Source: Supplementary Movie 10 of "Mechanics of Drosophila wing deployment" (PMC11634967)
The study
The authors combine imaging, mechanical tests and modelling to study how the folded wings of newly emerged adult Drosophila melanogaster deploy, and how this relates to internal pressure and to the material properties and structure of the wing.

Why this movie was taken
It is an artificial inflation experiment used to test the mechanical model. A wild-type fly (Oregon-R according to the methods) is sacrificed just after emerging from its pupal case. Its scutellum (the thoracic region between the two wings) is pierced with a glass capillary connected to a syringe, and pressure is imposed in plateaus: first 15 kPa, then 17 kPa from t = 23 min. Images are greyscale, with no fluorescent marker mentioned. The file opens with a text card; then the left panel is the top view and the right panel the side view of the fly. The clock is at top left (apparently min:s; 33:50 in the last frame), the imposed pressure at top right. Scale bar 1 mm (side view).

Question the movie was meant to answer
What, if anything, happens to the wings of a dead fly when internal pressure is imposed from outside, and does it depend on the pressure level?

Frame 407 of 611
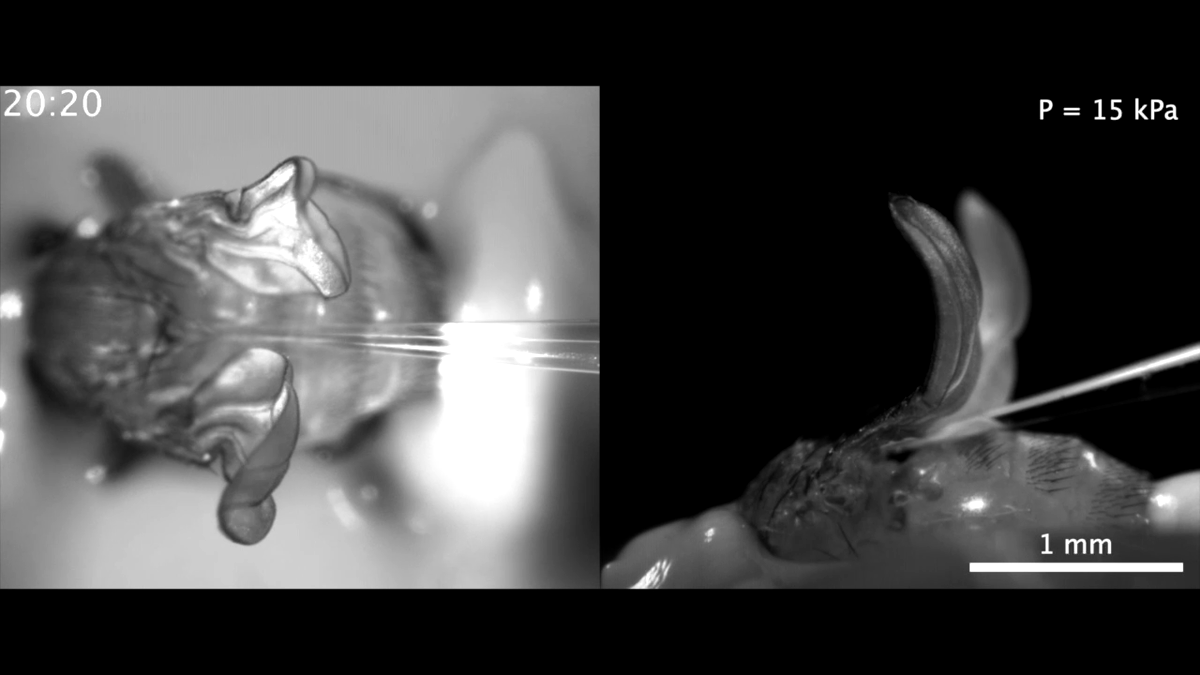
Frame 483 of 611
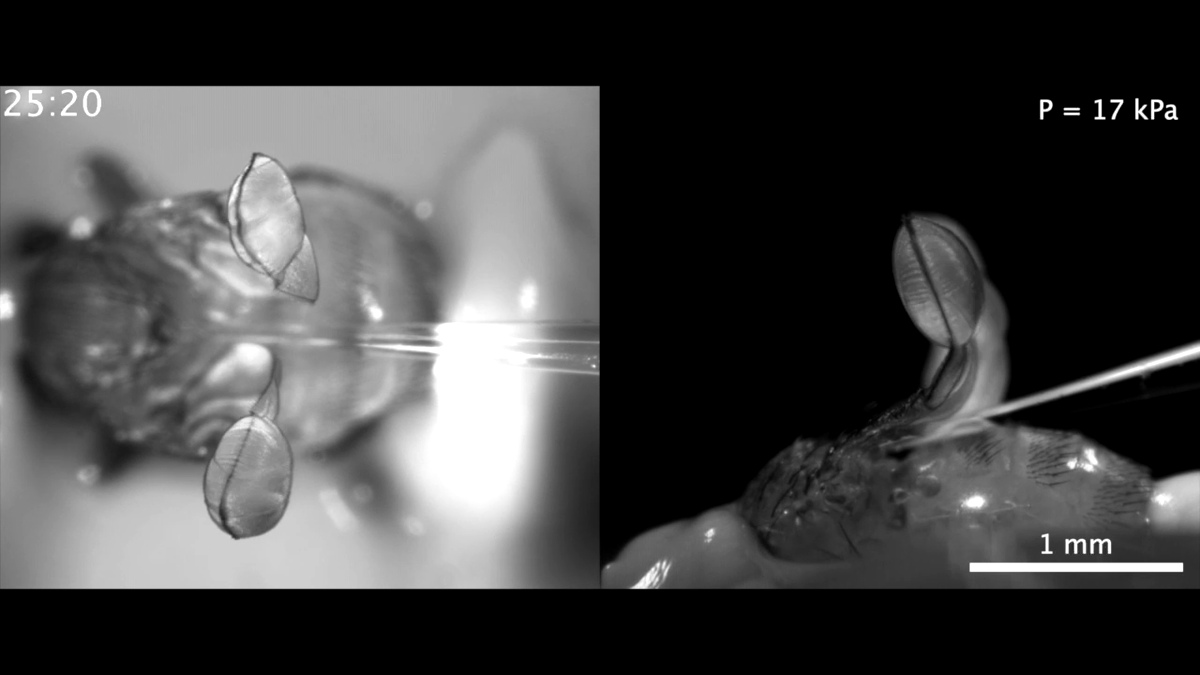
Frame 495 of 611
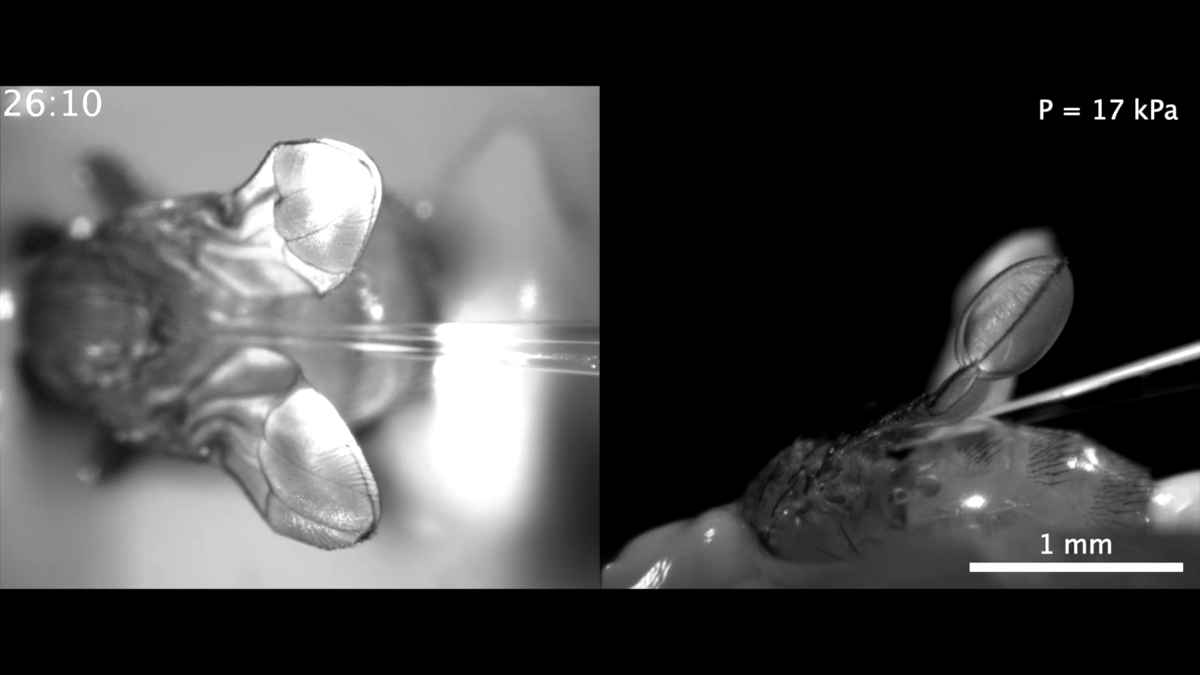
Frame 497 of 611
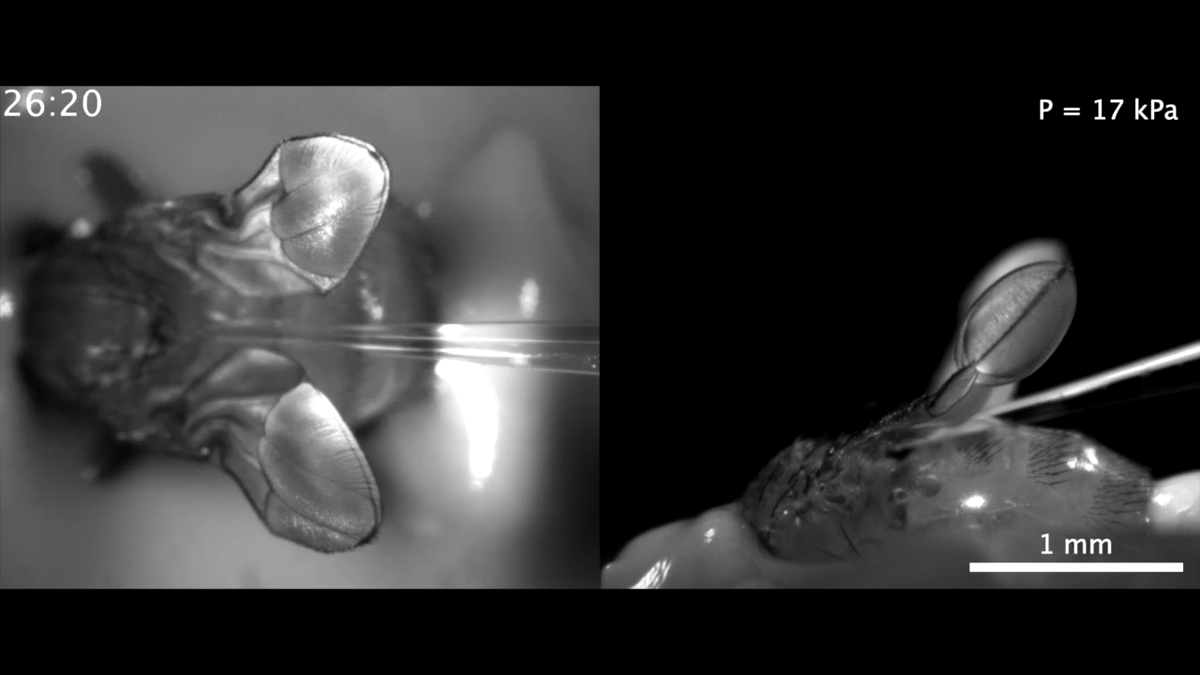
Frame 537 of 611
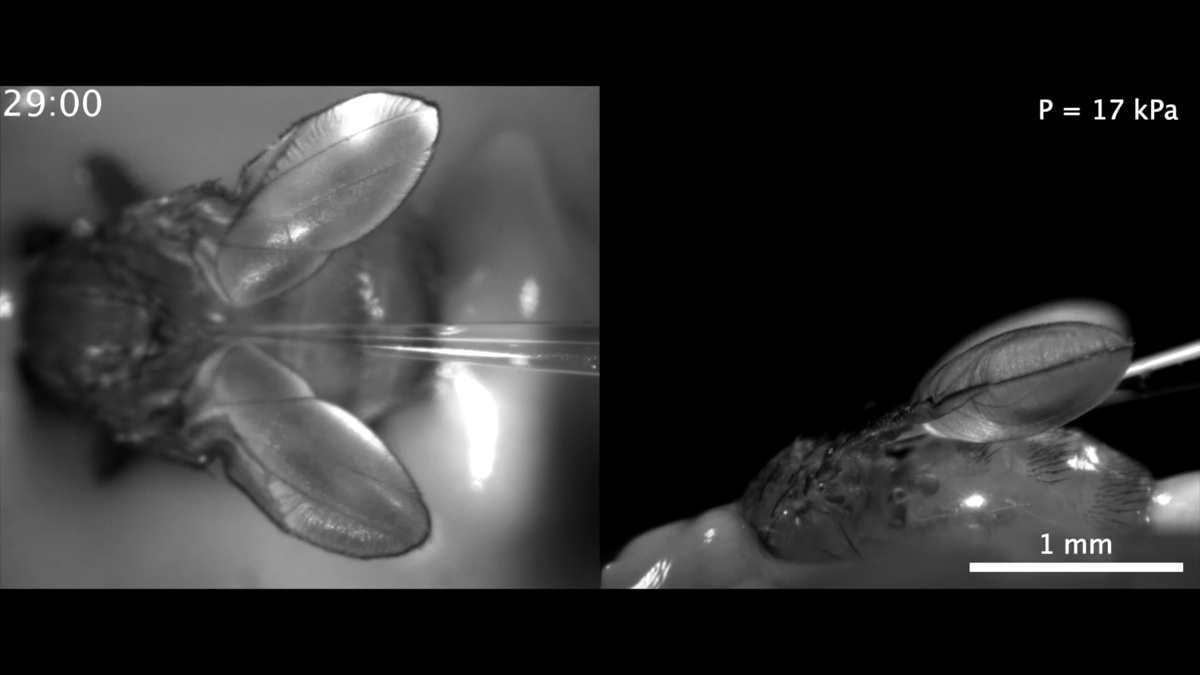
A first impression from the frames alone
The distal blade fills with fluid through a proximal blade that stays flat. Seen: from about 23:10 the left sheets part in mid-blade. By 25:20 the distal blade is a sac about 0.65 by 0.4 mm, while the blade between sac and hinge stays thin and folded until about 26:50. The right wing shows the same arrangement at 26:00-26:20. Inference: all the fluid in the sac must have passed through a region whose sheets were still tied. Vein lumens, or a thin gap between intact pillars, probably carried it. If the sac is roughly as deep as it is wide, it holds some tens of nanolitres gained in about two minutes, so this path is not strongly blocked. This weakens the idea that slow fluid entry alone limits unfolding at 15 kPa, although a bent vein may have had higher resistance earlier.

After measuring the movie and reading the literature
Wing balloons far out while its base stays flat
In one dead fly pumped with saline, both wings ballooned first away from the body while a strip at the wing base still looked flat, so liquid probably passed through the flat part; the route was not imaged, and the authors had already shown fluid filling the whole blade in living flies.

A newly emerged fly wing is two thin sheets tied together by tiny pillars. Here a dead fly is inflated with saline: at 15 kPa the folded wings open and curl, at 17 kPa the ties give way. The first reader saw the outer wing become a sac while the part joining it to the body stayed flat, and asked how liquid got through.

What is missing comes first. No dye, section or depth image of these wings exists, so route and pillars are unseen. It is one fly, and no other movie repeats the experiment.

The observation holds in 2 of 2 wings. In the left wing nothing is parted at 23:00; at 23:10 a blister lies in mid-blade, 0.34 mm from the hinge, and grows to 0.67 mm by 25:20. The margin below it measures 0.26-0.28 mm from 23:40 to 25:50, then shortens to 0.06 mm at 28:20. The right wing starts at 24:30, near its far end, and still has a flat base at 26:40. Against a truly fixed base, the flat area shrinks in top view in both wings before 25:50; turning of the wing and slow peeling cannot be separated. I therefore withdraw a stall.

The inference is partly supported. The left sac holds about 55-75 nL, 30 nL at the low end, while the blade could have stored 3-16 nL, so fluid must have come in past the base. A pillar gap of 7.5 um would lose under 100 Pa of 17 kPa, and a vein of 10 um radius under 50 Pa, but a 3 um vein several kPa. Pillar gap and wider veins both fit, and a hidden gap of tens of micrometres is possible. Because this conductance belongs to the unfolded wing, it says little about why unfolding at 15 kPa is slow; the right wing's late opening remains unexplained.

The authors already hold the main point. Their beads fill the whole blade in living flies, and they calculate that flow is far too fast to limit deployment. They report ballooning and show the sac on its thin base in Supplementary Fig. 14b. In what I read they do not say where rupture begins. Live-deployment movies show no sac in sampled frames, 3 of 3.

What is left is modest: rupture begins away from the hinge and reaches the base last. In the left wing it overlaps the mid-blade bend, though the fit also gives a higher value at the hinge end in one frame, and the right wing was not measured. Fluid-filled blisters of genetic origin are well known.

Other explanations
1. Proximal sheets already parted by tens of micrometres, unseen flat-on (about 15%). For: 1 px is 4.7 um, depth is not resolved, and the flat area does shrink in top view. Against: sharp sac edge and no bulge in either view.
2. Sac fed from fluid stored distally (<5%). Against: volume shortfall, at least about 2-fold.
3. Sac filled with gas (<5%). Against: PBS is injected. Not excluded optically.
4. Within the best explanation, veins as the main route (about 25%). For: enough conductance if radius is 5 um or more. Against: a 3 um vein would cost kPa; beads fill the whole blade, but in live flies.
5. Artefact (<1%). Against: two views, two wings.

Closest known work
Nearest: PMC11634967 (opened, source): same movie, ballooning, porous lumen, fast flow. Left as new: only the starting place, the order of peeling and a rough flow estimate.
PMC4072764 (opened, passages): genetic wing blisters, whole or partial, often filled with hemolymph; no imposed pressure or time course in passages read.
PMC2925898 (opened, passages): failed sheet closure collects hemolymph and blisters; different cause.
PMC10113369 (opened, passages): hydraulic wing expansion in cicadas; no delamination in passages read.
PMC10897427 (search opening only): protrusion network linking wing leaflets in development.

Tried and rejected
My earlier 'stalled proximal front' is withdrawn: constant along one margin in side view, but the flat area shrinks in top view in both wings. Stored-fluid source rejected on volume. Vein against pillar-gap flow could not be decided. Intensity profiles gave no thickness. Curvature as cause left open. Eight literature searches found no pressure-driven distal-first blister; they cover titles and abstracts of open papers only.

